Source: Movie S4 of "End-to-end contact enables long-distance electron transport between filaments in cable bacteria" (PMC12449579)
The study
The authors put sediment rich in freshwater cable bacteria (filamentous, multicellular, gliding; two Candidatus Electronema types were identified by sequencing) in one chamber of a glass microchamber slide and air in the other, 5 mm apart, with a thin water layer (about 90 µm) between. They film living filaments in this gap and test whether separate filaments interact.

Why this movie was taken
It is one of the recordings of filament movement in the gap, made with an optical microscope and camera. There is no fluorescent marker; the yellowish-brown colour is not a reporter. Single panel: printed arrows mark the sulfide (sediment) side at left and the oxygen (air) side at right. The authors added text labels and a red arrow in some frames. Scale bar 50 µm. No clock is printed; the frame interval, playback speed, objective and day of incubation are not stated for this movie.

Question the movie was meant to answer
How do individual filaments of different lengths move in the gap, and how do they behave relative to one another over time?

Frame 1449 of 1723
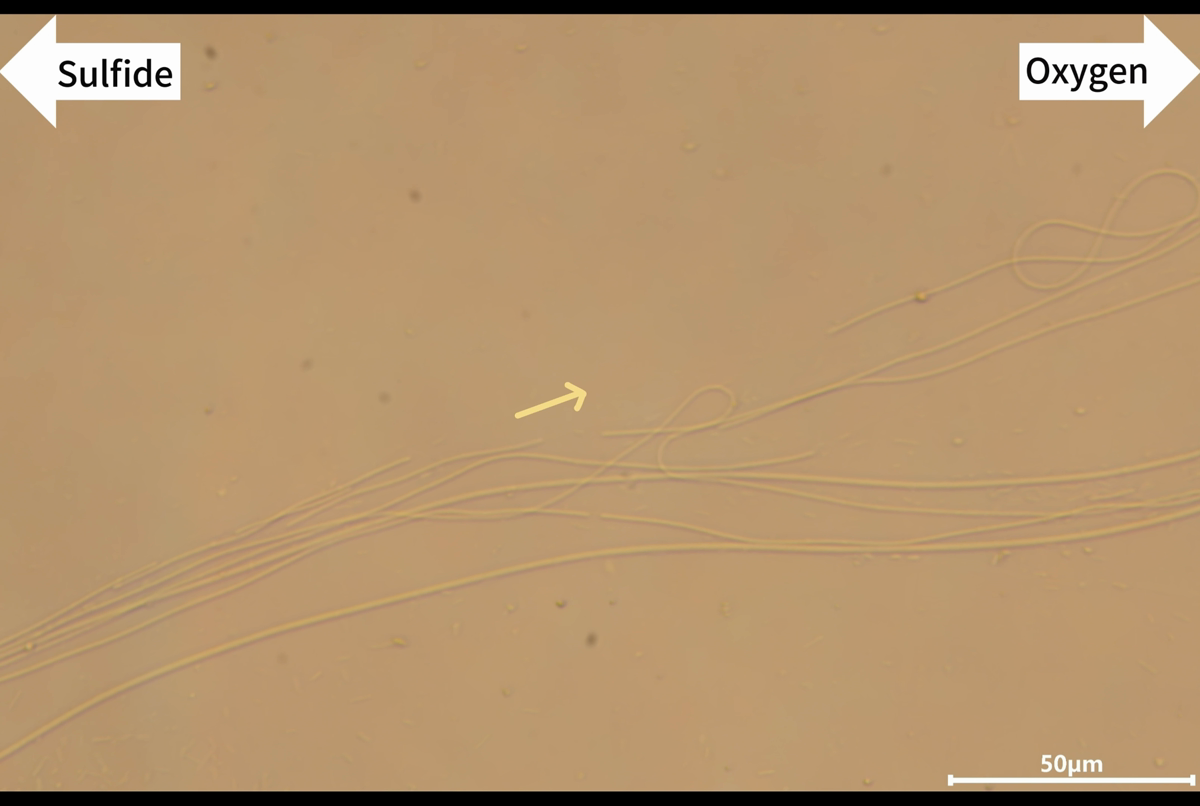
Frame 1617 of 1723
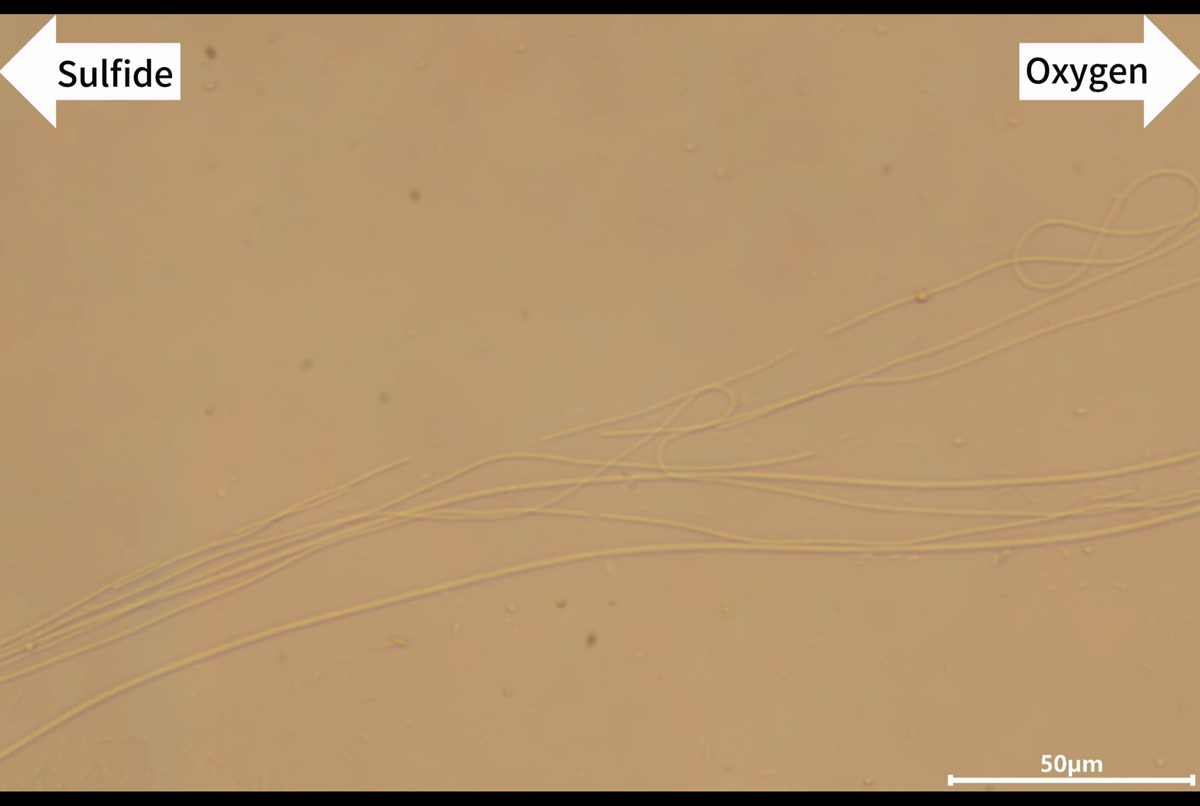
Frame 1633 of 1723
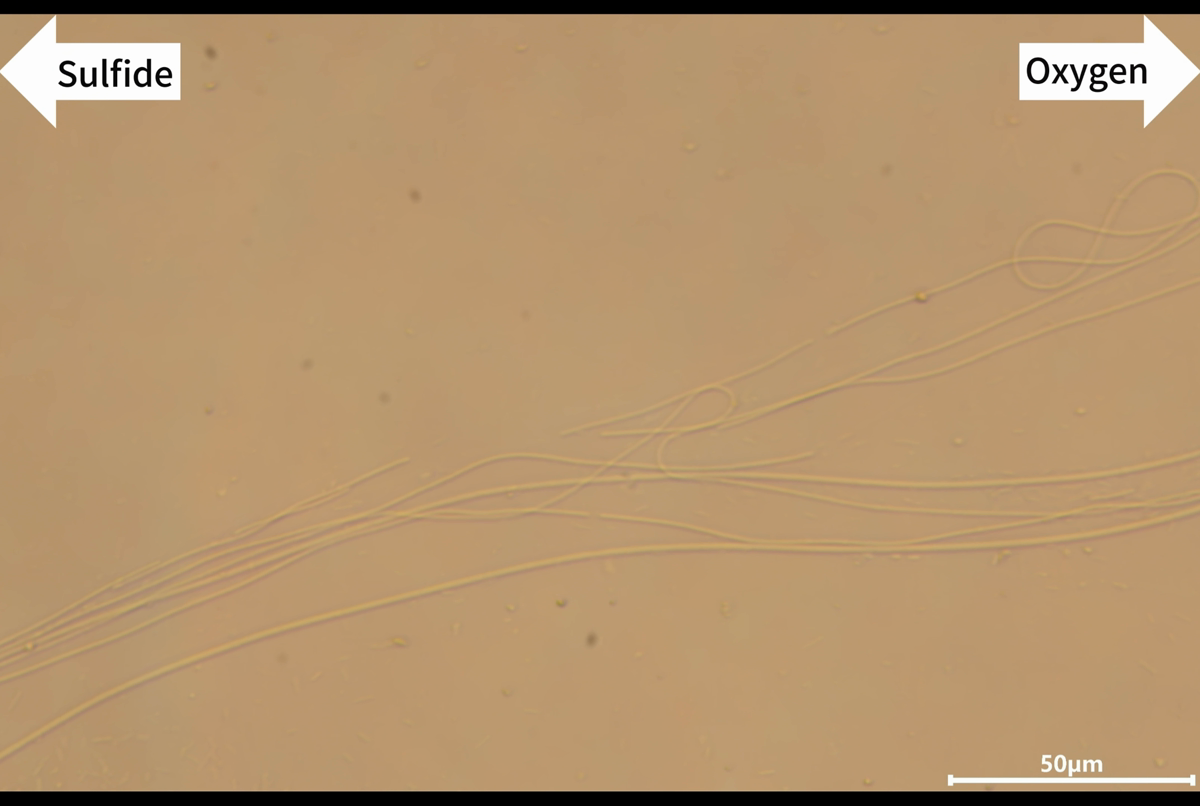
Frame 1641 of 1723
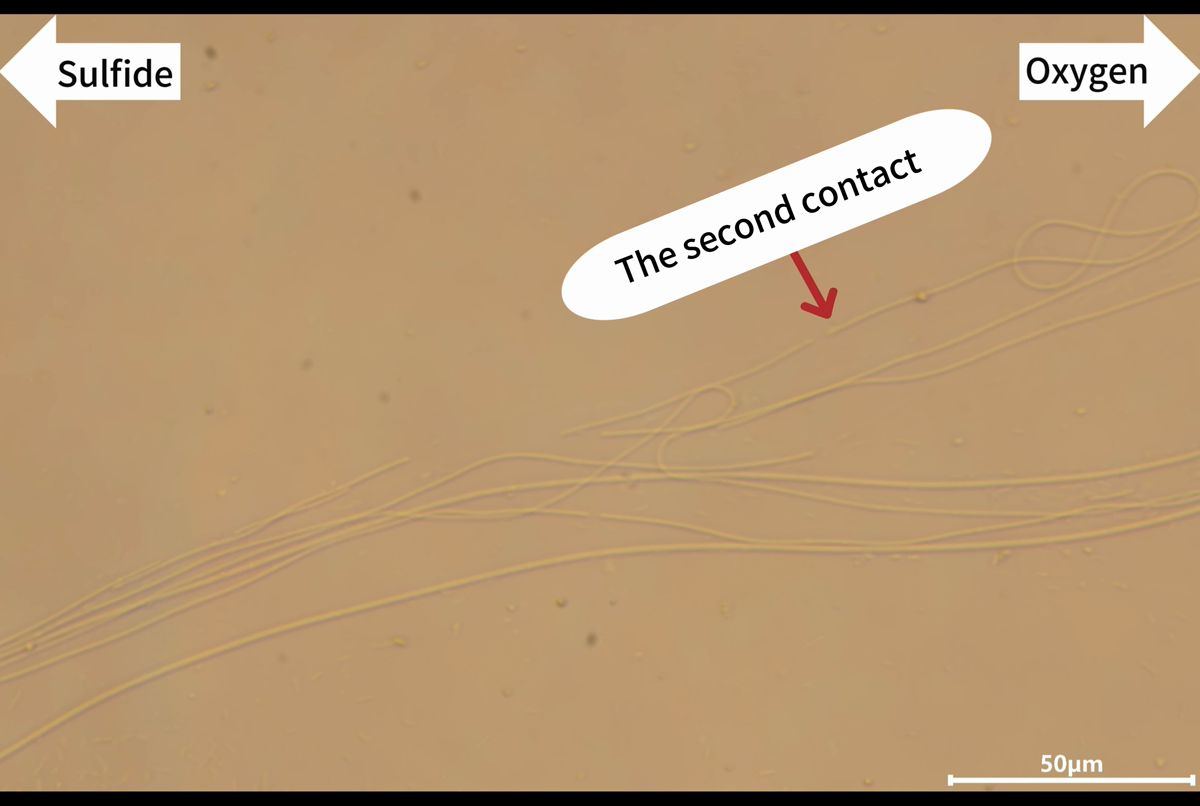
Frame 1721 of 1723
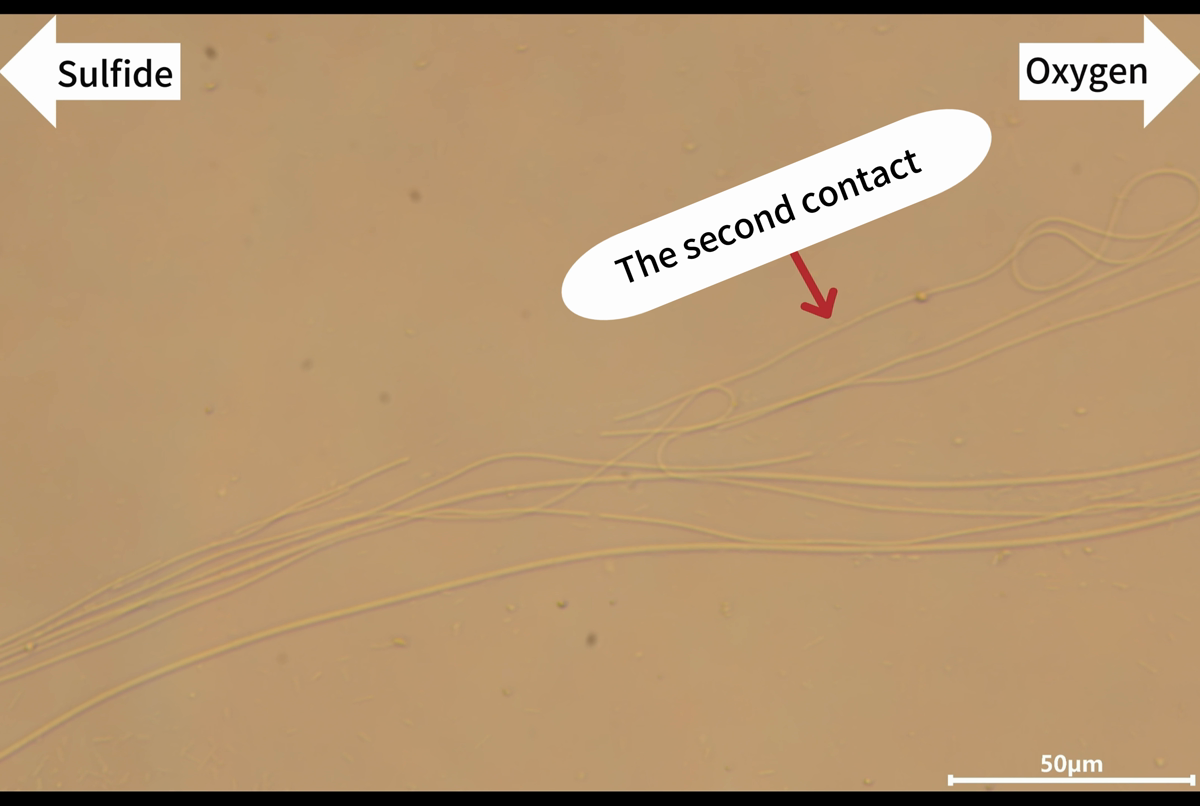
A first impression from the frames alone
The short filament returns along the lane its partner vacated, to the same end. Seen: after leaving the field, a chain of matching length comes back up the same line and crosses about 60 µm of glass that the partner's shaft had occupied before being displaced. It arrives aligned with that same end, with no visible sideways search. Inference: a persistent track of secreted material, laid by the partner or by itself, would explain this without attraction. From other work, gliding cyanobacteria shuttle on lasting tracks. The lane makes repeat meetings likely, so two meetings are not two independent random hits.

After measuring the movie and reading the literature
Short cable bacterium retraces its earlier path
One short cable-bacterium filament leaves and a filament of equal length comes back along the same bent line on the glass, to within about 0.2 micrometres, and meets the same partner end again; the paper already reports this and credits a secreted trail.

Cable bacteria glide on glass and can leave polymer behind. The question was whether a short filament that leaves a partner's end and returns uses the same line, and whether that line had been the partner's. The cause cannot be tested in this recording: nothing was stained, wiped or moved, and the empty lane shows no residue.

The observation holds, for one filament, one partner and one return. At the start the partner's shaft lies along the lane with its end near x 545. The short filament meets it end to end at about frames 250-280, and the junction moves toward the oxygen side until about frame 830. The partner gives up about 62 µm of glass; the abutment begins about 400 frames before the printed "first contact". The short filament withdraws, the lane stays empty for about 400 frames, and a filament of equal length (55.8 and 55.6 µm) comes back up it. Both forward passes lie within 0.2 µm of the partner's earlier shaft. The lane bends; a straight continuation would miss by about 4 µm.

Two results narrow the first reader's reading. The filament also retraces its line at x 415-540, where the partner was never seen (20 of 24 positions), so a partner's lane is not required. In Movie S3 the one filament that re-advances keeps its own line beside its neighbour's. Movies S1 and S2 hold no return to test.

One result cuts both ways. A filament that reversed on open glass came back 2.4-8 µm off its outward path. Retracing is therefore not automatic, but its own trail did not hold it either; it swung sideways and may have been loosely attached.

A lasting surface track is the best explanation (inferred, about 70%). A groove, guidance by the bundle, and steering are not excluded; the partner's end never left the line, so attraction was not put to the test. That two meetings on one track are not independent is logic, not measurement.

The source paper states the main thing: the shorter filament "always follows the same trajectory (Movie S4)", and stained EPS trails "appear to guide consecutive end-to-end contacts". It did the lectin staining the first reader proposed. Its Figs 1 and 3-6 do not show this event; Figs S7 and S9 could not be opened. Track shuttling is known in cyanobacteria. What is left is small: the partner held the lane first and gave way along it, in one event. I score it low.

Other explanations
(a) Steering to the partner's end, 10%. For: same end reached. Against: it follows a pre-existing bent line, including 25 µm before the lane. The deciding test (end moved off the line) did not occur.
(b) Stiff filament gliding straight or backing along its own body, 8%. Against: the tip withdrew to x<541, the lane stood empty about 400 frames and straight extrapolation fails by 21 px. Part of its body may have stayed in the bundle line at left, out of my measurement.
(c) Groove, scratch, or neighbouring filaments as guide, 10%. Bright-field cannot exclude a groove; the bundle may guide the filament at x<540; the hairpin touches the lane only near x 690-720.
(d) A different filament of equal length, 2%. Identity is inferred from length; it is lost in the bundle between visits.

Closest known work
PMC12449579 (source, opened): same movie, same observation, same EPS-trail explanation. Left as new: the sub-micrometre lane measurement, the partner's earlier occupation of the lane, and the non-retracing filament.
PMC12286601 (opened at passages): Fluctiforma filaments under agar stay mostly on tracks, possibly slime, and reverse at the ends; on glass paths are less defined. Same: shuttling on a lasting track. Differs: organism, agar, no partner end.
PMC4284469 (opened at passages): in Phormidium a sheath, once formed, guides repeated back-and-forth movement. Same principle, different organism.
PMC9998039, PMC10036481: not opened; search openings concern flocking bacteria.

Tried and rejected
Visible residue: none. First lateral-shift run cross-matched neighbouring filaments and the bead; redone with a restricted search. First try left of x 530 failed (sd 5 px); redone along the short filament's own path, 20/24. Plain-background drift patches returned about 0 and are uninformative (codec); the bead patch differs from the shaft by 0.2-0.55 px, so the residual is quoted as ≤0.2 µm. Speed before the first abutment: tracker failed, no claim. Pushing versus self-retraction: coil change rises from frame ~286 (0.22 to 0.29-0.52), near the time the ends meet, but a codec glitch sits at 301; unresolved.

